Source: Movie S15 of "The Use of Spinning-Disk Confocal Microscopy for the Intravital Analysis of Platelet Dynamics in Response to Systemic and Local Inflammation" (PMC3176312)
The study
The authors label platelets inside living, anaesthetised mice and film them by spinning-disk confocal microscopy in several tissues, with and without the bacterial product LPS.

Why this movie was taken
It is the LPS condition for muscle; a separate movie shows a saline-injected control. A postcapillary venule of the exposed cremaster muscle of a C57BL/6 mouse is filmed 4 h after local injection of LPS (0.5 µg/kg in saline). Single panel. Red: platelets (PE anti-CD49b, which also stains rare NK cells, larger and fainter). Blue: neutrophils (Alexa Fluor 647 anti-Gr-1). Green: endothelium (Alexa Fluor 488 anti-CD31). Colours are captured one after another (typically 500 ms each in this tissue), so fast-moving objects may appear displaced between colours. 20× water objective; scale bar 20 µm. The frame interval is not stated and no clock is visible in the frames supplied; a white arrow added by the authors appears at about 18 s.

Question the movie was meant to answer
After local LPS, where are platelets and neutrophils in the venule, how do they move, and what, if anything, do platelets contact?

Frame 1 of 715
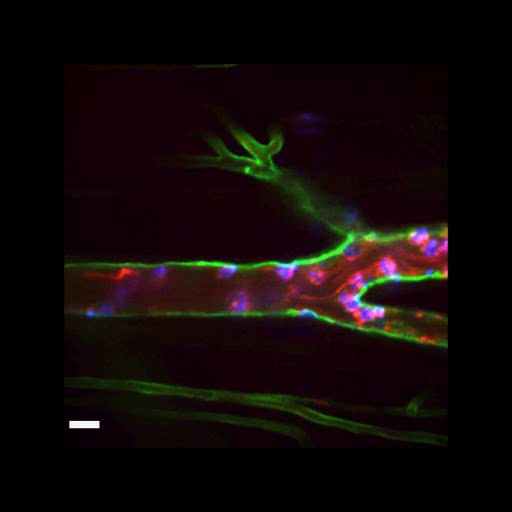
A postcapillary venule drains capillary blood from the cremaster muscle, and it is also where leukocytes usually leave the circulation. CD31 outlines its endothelium, including a junction where two branches meet a wider trunk, and the thin capillaries among the muscle fibres. In a saline-injected control venule from the same study, few neutrophils are in view, and platelets mostly stream past, although some touch or settle on the endothelium. LPS, sensed largely through TLR4, is known to make endothelium display selectins and ICAM-1, which slow and then hold neutrophils. The experiment asks whether platelets also settle and, if so, on endothelium or on neutrophils.

Four hours after LPS, the venule already looks inflamed: many Gr-1-positive neutrophils lie along its wall, clustering at the crotch of the junction, where disturbed flow may favour capture. Many carry CD49b-positive platelets on their surface, while long stretches of endothelium are bare of platelets, suggesting that neutrophils are the main landing site. Platelet P-selectin binding neutrophil PSGL-1 is a likely link, though neither is labelled. A few neutrophils appear platelet-free, including one flattened against the trunk wall, and a few small platelet signals lie near endothelium in the lower branch. Curved platelet streaks in the lumen indicate that blood is still flowing, probably from the branches into the trunk. One frame cannot separate firm adhesion from rolling, or stable contact from passing overlap.

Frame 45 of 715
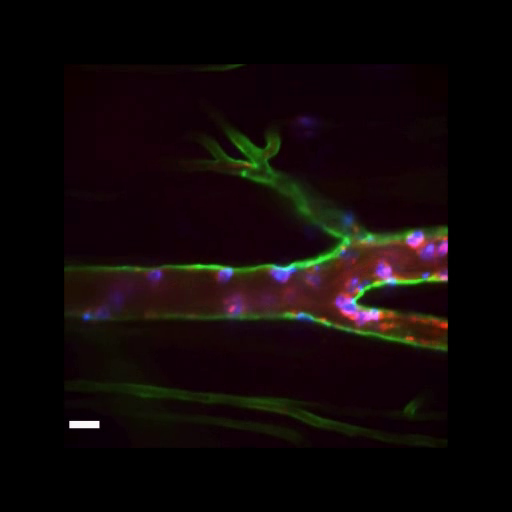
The neutrophils are firmly arrested rather than rolling: nearly every Gr-1-positive cell along the trunk, in the upper branch and at the crotch keeps its place relative to the CD31-lined wall, while the whole tissue shifts slightly. This probably reflects β2-integrins holding endothelial ICAM-1, though neither is labelled. Platelet signal also persists on the crotch cluster and on several upper-branch neutrophils, which makes chance overlap unlikely there and supports lasting contact. The dimming of platelets on a few cells near the junction could be detachment or a small focus change.

Unbound platelets behave differently. The bright one in the trunk is gone, and those in the upper branch blur into changing streaks, so blood still flows quickly there. In the lower branch, platelets appear as separate spots that change position, with more beside the crotch cluster by the end. Flow is probably slower there, perhaps partly obstructed by the neutrophils, but these platelets have not yet shown stable attachment.

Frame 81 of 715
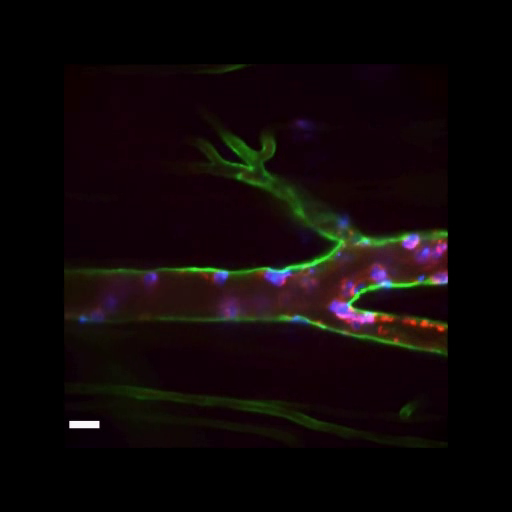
The arrested neutrophils keep acting as a sticky surface, but the platelets on them turn over. All the major Gr-1-positive cells hold their wall positions, and the crotch cluster stays platelet-coated. Around the upper-branch neutrophil nearest the crotch, however, CD49b signal changes shape repeatedly, forming brief projections and streaks, which suggests that platelets tether loosely and are pulled by flow. Platelet signal also appears at the edges of two neutrophils on the trunk's upper wall; whether it lasts is not yet clear. The lower trunk neutrophil's platelets fade while the cell itself blurs, so focus, not detachment, may explain that loss.

In the lower branch, platelets shift along the crotch-side wall and end as a row of discrete spots, consistent with slow near-wall travel or transient tethering rather than firm adhesion. Platelets also appear intermittently in the small tributary, so it still carries blood, probably into the junction.

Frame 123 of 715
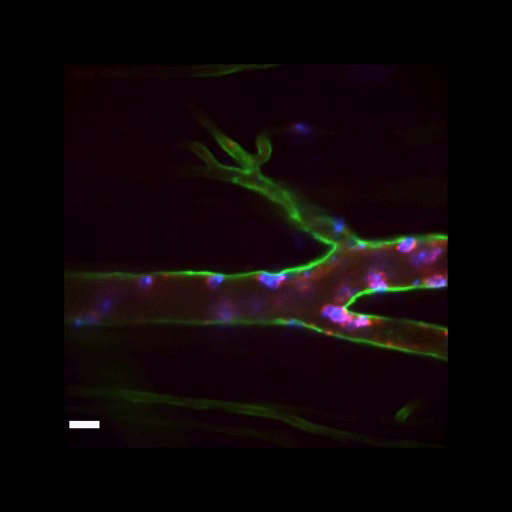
The platelets lined up along the crotch-side wall of the lower branch were not held by the endothelium: the row blurs, thins and is mostly gone by mid-interval, while the crotch neutrophils beside it keep their CD49b-positive coat. Flow probably carried these platelets off, perhaps after a brief slowdown, so this wall does not match the neutrophils as a lasting attachment site. On the opposite wall one small platelet behaves differently. It stays within about 1 µm of the same point on the CD31-lined wall from early in the interval to its end, with no neutrophil beside it, so it is probably held by endothelium or by matrix exposed there.

The upper-branch neutrophil nearest the crotch is one of a pair, standing toward the lumen beside a second cell pressed against the wall. The lumen-side cell again exchanges or rearranges its platelets: signal thins, reappears on different sides, and ends as a brighter cap facing the lumen. Elongated platelet streaks pass it early on, so loose tethers are probably breaking and re-forming under shear. The large neutrophil on the trunk's upper wall retains platelet signal at its edge, supporting lasting contact there. All major neutrophils remain arrested.

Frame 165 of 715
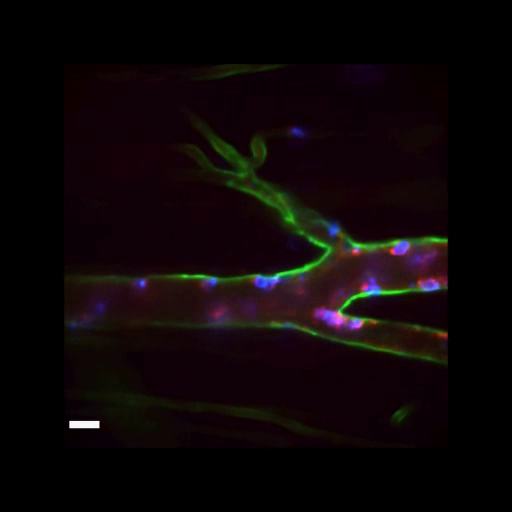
The neutrophils stay arrested while shear keeps stripping and replacing their platelets. Of the pair nearest the crotch, the lumen-side neutrophil loses most of its platelet cap within an exposure or two while its Gr-1 signal hardly changes, so those platelets really detached; afterwards the cell itself slips out of focus and can no longer be scored. The fresh CD49b signal that then appears on the trunk-facing side belongs to its partner against the wall. Two neighbouring neutrophils briefly trail platelet streaks toward the trunk, one along each wall. That shared direction fits blood draining from branch to trunk, pulling out platelets anchored at one end, probably through P-selectin–PSGL-1 bonds. The crotch cluster keeps its coat, perhaps because flow is gentler there or several neutrophils hold each platelet.

The platelet on the far wall of the lower branch keeps its place until late in the interval, brightens, and then fades to a trace. It held one point for about twelve successive exposures in all, so binding there was real but temporary. A new platelet spot persists at the tributary mouth, but beside a small Gr-1 signal, so it may be resting on a neutrophil. Platelet signal returns on the blurred lower-trunk neutrophil, through either refocusing or new capture.

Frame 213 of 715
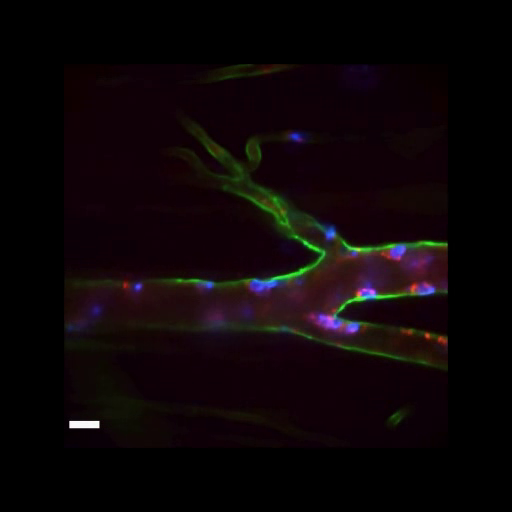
The arrested neutrophils are recapturing platelets, and one gains a fuller coat. The wall-side neutrophil of the pair nearest the crotch acquires a rim of CD49b signal by mid-interval and keeps it to the end. Its Gr-1 signal stays steady meanwhile, so the rim reflects new platelets, probably several at once, rather than a change of focus. Its lumen-side partner is now blurred, leaving the wall-side cell as the one that can be followed nearest the crotch. On its two neighbours, platelets shift between the lumen-facing and trunk-facing sides, and one again trails toward the trunk, consistent with tethers dragged by shear. The crotch cluster stays decorated, more thinly at its lower-branch end.

The platelet at the tributary mouth is lost while the small Gr-1 signal remains, so that contact was temporary. The signal on the trunk's large upper-wall neutrophil is also intermittent, which weakens my earlier reading of lasting contact. Platelet spots again line the crotch-side wall of the lower branch, and one shifts toward the trunk by only a few micrometres between exposures, suggesting that slow, near-wall passage recurs there. A platelet newly beside a trunk neutrophil may be captured or merely passing.

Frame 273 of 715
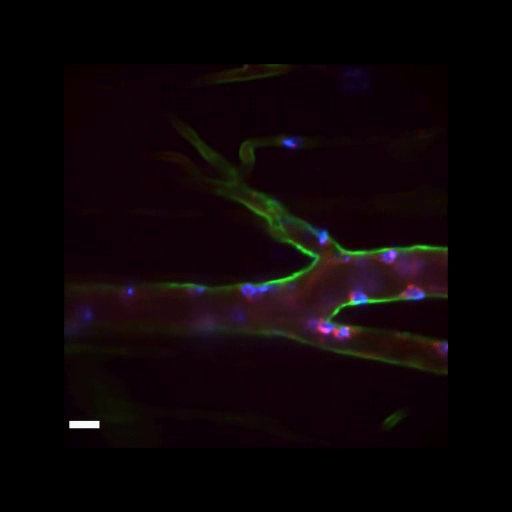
Shear keeps stripping platelets while the neutrophils beneath them stay put. The upper-branch neutrophil nearest the crotch loses most of its CD49b rim and keeps only a changing trunk-facing patch, so its coat was short-lived. The neutrophil on the wall opposite also ends sparsely decorated. At the crotch, platelet signal instead strengthens on the lower-branch end of the cluster, probably through new capture from that branch.

In the lower branch, platelets creep along the crotch-side wall before the row thins again. One advances about 1 µm per exposure toward the trunk over six exposures, far slower than the streaks in the upper branch, which is what repeated tethering to endothelium would produce. The platelet beside the trunk neutrophil was only passing: it moves along the wall away from the junction and disappears. Curved platelet streaks also leave the tributary toward the trunk, in line with the inferred flow direction. One neutrophil crosses the upper branch as a long Gr-1 streak in a single exposure, with a platelet streak alongside, then is gone without arresting. They may travel as a complex, but sequential colour capture leaves this unproven.

A platelet-bearing neutrophil now appears at the far end of the lower branch, probably revealed by tissue drift rather than newly arrived.

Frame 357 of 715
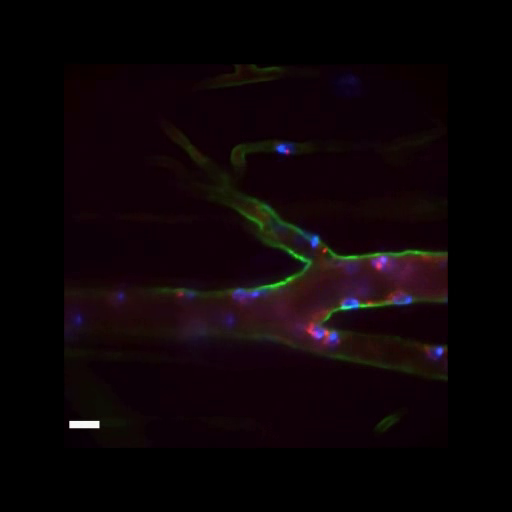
The arrested neutrophils now differ clearly in how well they hold platelets, while another neutrophil passes without stopping at all. A Gr-1-positive cell appears in the lower branch and, one exposure later, a Gr-1 signal that is probably the same cell lies about 80 µm away in the trunk, then is gone. This gives direct support for flow from branch to trunk. It also shows that the lower branch still carries cells quickly in mid-stream, even though platelets at its crotch-side wall creep only 2–3 µm per exposure in the same direction, as if repeatedly tethered.

The upper-branch neutrophil opposite the one nearest the crotch, sparsely decorated before, gains CD49b signal early and keeps it to the end. The one nearest the crotch rebuilds a trunk-facing patch, then loses it and ends almost bare. Both sit in the same branch, so local shear or the density of binding sites on each cell probably matters. The crotch cluster thins and refills, and its platelets finally stretch along the crotch tip.

The platelet row lies trunkward of the far lower-branch neutrophil, which regains and then loses a trunk-facing cap, so some of these platelets may be shed from it. Platelets in the tributary remain brief visitors, and its wall neutrophil stays largely bare. A neutrophil in the narrow capillary above holds its place with platelet signal attached, perhaps wedged as well as adherent.

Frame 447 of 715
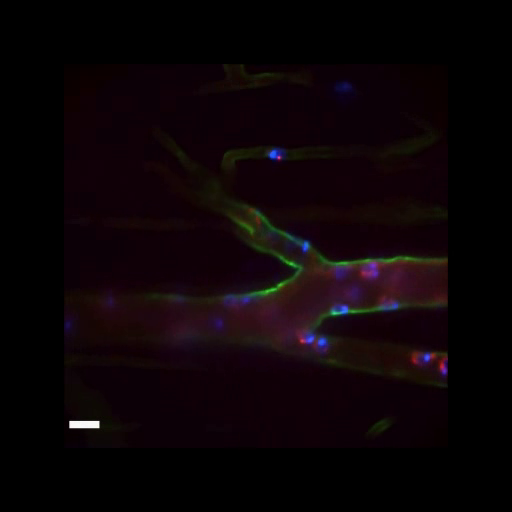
The platelets that stay on neutrophils are increasingly those on the downstream side. In the lower branch, the far neutrophil rebuilds the trunk-facing cap it had lost, and by the end the CD49b signal there is bright. At the crotch, platelets between the two neutrophils disappear while a patch remains on the trunk-facing tip. Drag probably pulls tethered platelets into this sheltered wake; in other inflamed venules, arrested neutrophils also gather PSGL-1 at one pole, which could favour the same site.

In the upper branch, the neutrophil nearest the crotch stays nearly bare, catching a platelet only briefly, whereas the one opposite keeps its coat as platelets shift around it, so the difference between them persists. The capillary neutrophil holds the same small platelet signal throughout, suggesting weak shear there. Upstream, a brief platelet streak shows the tributary is still perfused.

Another platelet-bearing neutrophil comes into view as the tissue drifts. No neutrophil visibly crosses the CD31-lined wall.

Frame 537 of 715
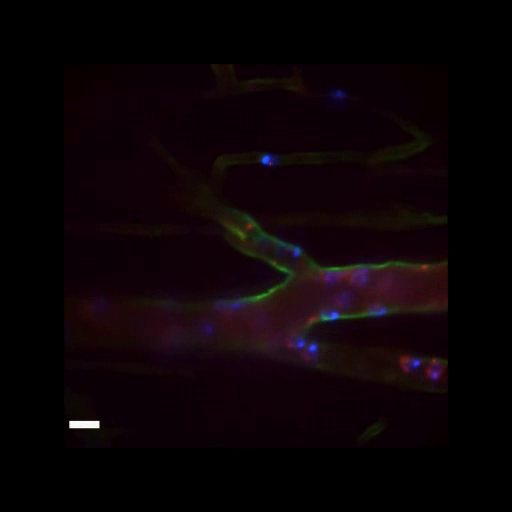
The clearest platelet contact in this interval is with endothelium rather than with a neutrophil. A platelet arrives on the tributary wall near its mouth, stays within about 1 µm of one point on CD31 for eight successive exposures, and then dims, with no neutrophil beneath it. Direct binding to endothelium, or to matrix exposed there, therefore does occur, even if it is uncommon beside the many platelets on neutrophils. A dim signal returns at that point by the end, when another platelet also appears farther upstream in the tributary.

The neutrophils remain the fixed part of the system while their platelets turn over. On the upper-branch neutrophil opposite the one nearest the crotch, CD49b and Gr-1 signals both fall by about half, so the cell is leaving focus and platelet loss cannot be concluded. Bright platelets appear briefly on the trunk-facing side of two other upper-branch neutrophils and then vanish, again consistent with short tethers in the sheltered wake.

At the crotch tip, the platelet patch dims but persists. In the lower branch, the far neutrophil keeps its trunk-facing cap, with platelets scattered trunkward of it midway, and its decorated neighbour comes fully into view through drift. The capillary neutrophil also keeps its small platelet. The late platelet on the upper branch's outer wall may only be passing.

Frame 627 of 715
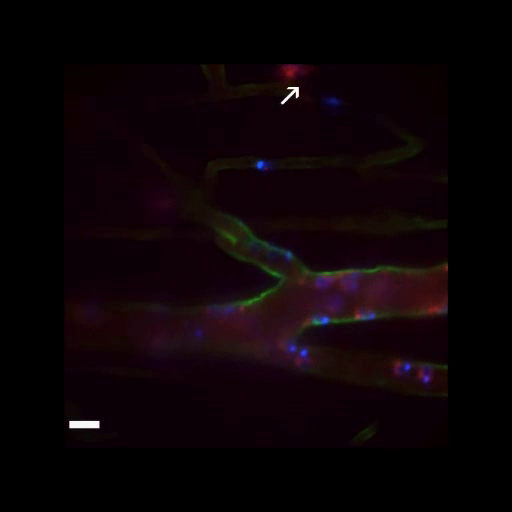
A mixed aggregate of platelets and Gr-1-positive cells, probably neutrophils, now enters a capillary above the venule, so platelet–leukocyte binding is not confined to arrested cells. The aggregate appears abruptly, 29–33 µm long and stretched along the narrow lumen, with CD49b signal reaching farther back than Gr-1, and advances 8–9 µm per exposure. At a bend it compacts to about 20 µm, pauses for several exposures and turns; by the end it sits just beyond the bend at the limit of view. The shape change suggests deformable cells squeezed by the capillary wall. Its CD49b and Gr-1 signals stay together while it pauses, making misregistration between colours an unlikely explanation. It may have formed upstream or broken off from adherent cells; its origin is not visible. Such clumps could obstruct a capillary, and this one has slowed sharply, but whether it has lodged is not yet clear.

In the venule, neutrophils stay arrested. The neutrophil nearest the crotch holds a trunk-facing platelet cap for much of the interval, the lower-branch pair keeps its coats, and another upper-branch neutrophil gains platelets on its trunk-facing side near the end. On the tributary wall the dim signal at the earlier binding point lasts for most of the interval before fading, while a separate platelet upstream comes, stretches and disappears.

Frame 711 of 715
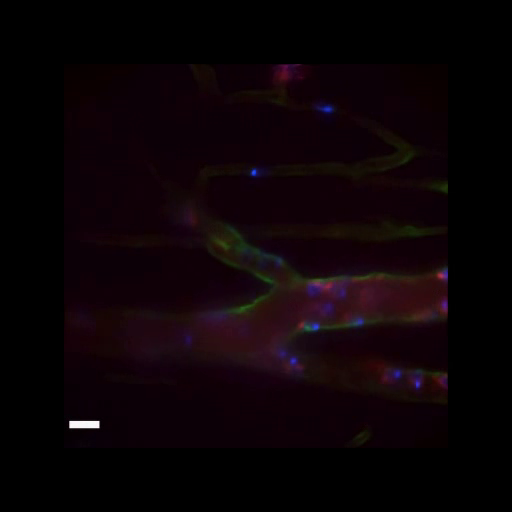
The capillary aggregate has stopped: its mixed CD49b and Gr-1 signal holds the same place just beyond the bend for the whole interval, moving only with the drifting tissue, so it is probably wedged. A platelet spot appears briefly at that bend, and streaks flash through other capillaries, so the network is still perfused. A second, out-of-focus mixed cluster moves about 20 µm toward the tributary's upstream end, then stalls there, suggesting that platelet-bearing leukocytes also move and stop in small vessels.

In the tributary, a platelet lands on the same stretch of wall that held one before and creeps about 8 µm toward the venule over seven exposures, then leaves. It lies several micrometres from the nearest Gr-1 signal, so slow translocation on endothelium is the likeliest reading.

In the upper branch, the neutrophil nearest the crotch again shows a trunk-facing platelet cap and keeps it, while its neighbour on the same wall progressively loses its own. Platelet signal also brightens, fades and returns between two neutrophils on the opposite wall. The neutrophils themselves stay arrested and the lower-branch pair stays decorated, so adhesion to endothelium outlasts most platelet contacts. The capillary neutrophil's small platelet signal fades, by detachment or defocus. Long endothelial stretches remain bare, supporting neutrophils as the main platelet landing sites.

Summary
Four hours after LPS, the venule wall holds firmly arrested neutrophils, and these act as sticky but leaky platforms for platelets. From frame 1, Gr-1-positive cells line the trunk and upper branch and cluster at the crotch, many carrying CD49b signal. Those that can be followed stay on their stretch of CD31-lined wall throughout, while drift carries the tissue through the field; one in the upper branch shifts several micrometres toward the trunk, by slow crawling or tissue stretch. Their platelets turn over: coats shrink, trail toward the trunk and reform (frames 81–273), then differ between neighbours (273–357). Retained platelets often lie on the trunk-facing, downstream side (447–711). Other neutrophils pass without stopping, one covering about 80 µm from lower branch to trunk between two exposures (by 357). A mixed platelet–Gr-1 aggregate about 30 µm long enters a capillary by frame 627 and stays beyond a bend to 711. β2-integrin–ICAM-1 adhesion and P-selectin–PSGL-1 tethers, with Mac-1 bonds to platelets also possible [PMC5116072], probably explain this, but none is labelled. A moving focal plane and falling signal limit the late trunk and upper-branch readings. The file shows about 119 exposures, each repeated for six frames, and their real spacing is not given.

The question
The movie answers it partly. Neutrophils sit mostly on the venular endothelium and are stationary; at least two pass without arresting (by 273 and 357), and none visibly crosses the wall. Platelets stream through the lumen or bind, mostly transiently, to arrested neutrophils (1, 123, 273, 447). Long stretches of endothelium stay bare, but a minority of platelets contact the wall without a neutrophil: one stays put in the lower branch for about twelve exposures (123–165), one in the tributary for eight (by 537), and others creep toward the trunk at roughly 1–3 µm per exposure (213–357, 711). The saline control venule shows very few neutrophils and some CD49b spots on endothelium, one lasting most of the movie. The abundant neutrophils and their platelets therefore fit an LPS effect, whereas platelet–endothelium contact need not be one; two movies cannot prove either. The bonds and true contact durations remain unknown.

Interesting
Platelets often collect on the trunk-facing side of neutrophils (447, 711). Drag into a sheltered wake or a PSGL-1-rich pole, proposed elsewhere as a platelet-binding site [PMC5116072], could explain this. I am moderately confident of the pattern, less of the cause. Labelling PSGL-1, blocking P-selectin and measuring or altering flow would separate them.

Neighbouring neutrophils hold platelets differently: in the upper branch, one was nearly bare while the one opposite gained a coat (357–447), and the bare one later regained a cap (627–711). The early difference is sound, because both cells' Gr-1 signal was strong; the later fading of the opposite cell is largely focus. Local shear, receptor density or neutrophil activation could vary. Focus-stabilised z-stacks with activation markers and local flow measurements would test it.

Mixed platelet–leukocyte aggregates enter and stop in capillaries (627–711), which could impair muscle perfusion. I am fairly sure they exist and that one stopped, but unsure of their origin or effect. Faster, simultaneous-colour imaging with a plasma tracer, Ly6G labelling and P-selectin blockade would show where they form and whether they obstruct flow.

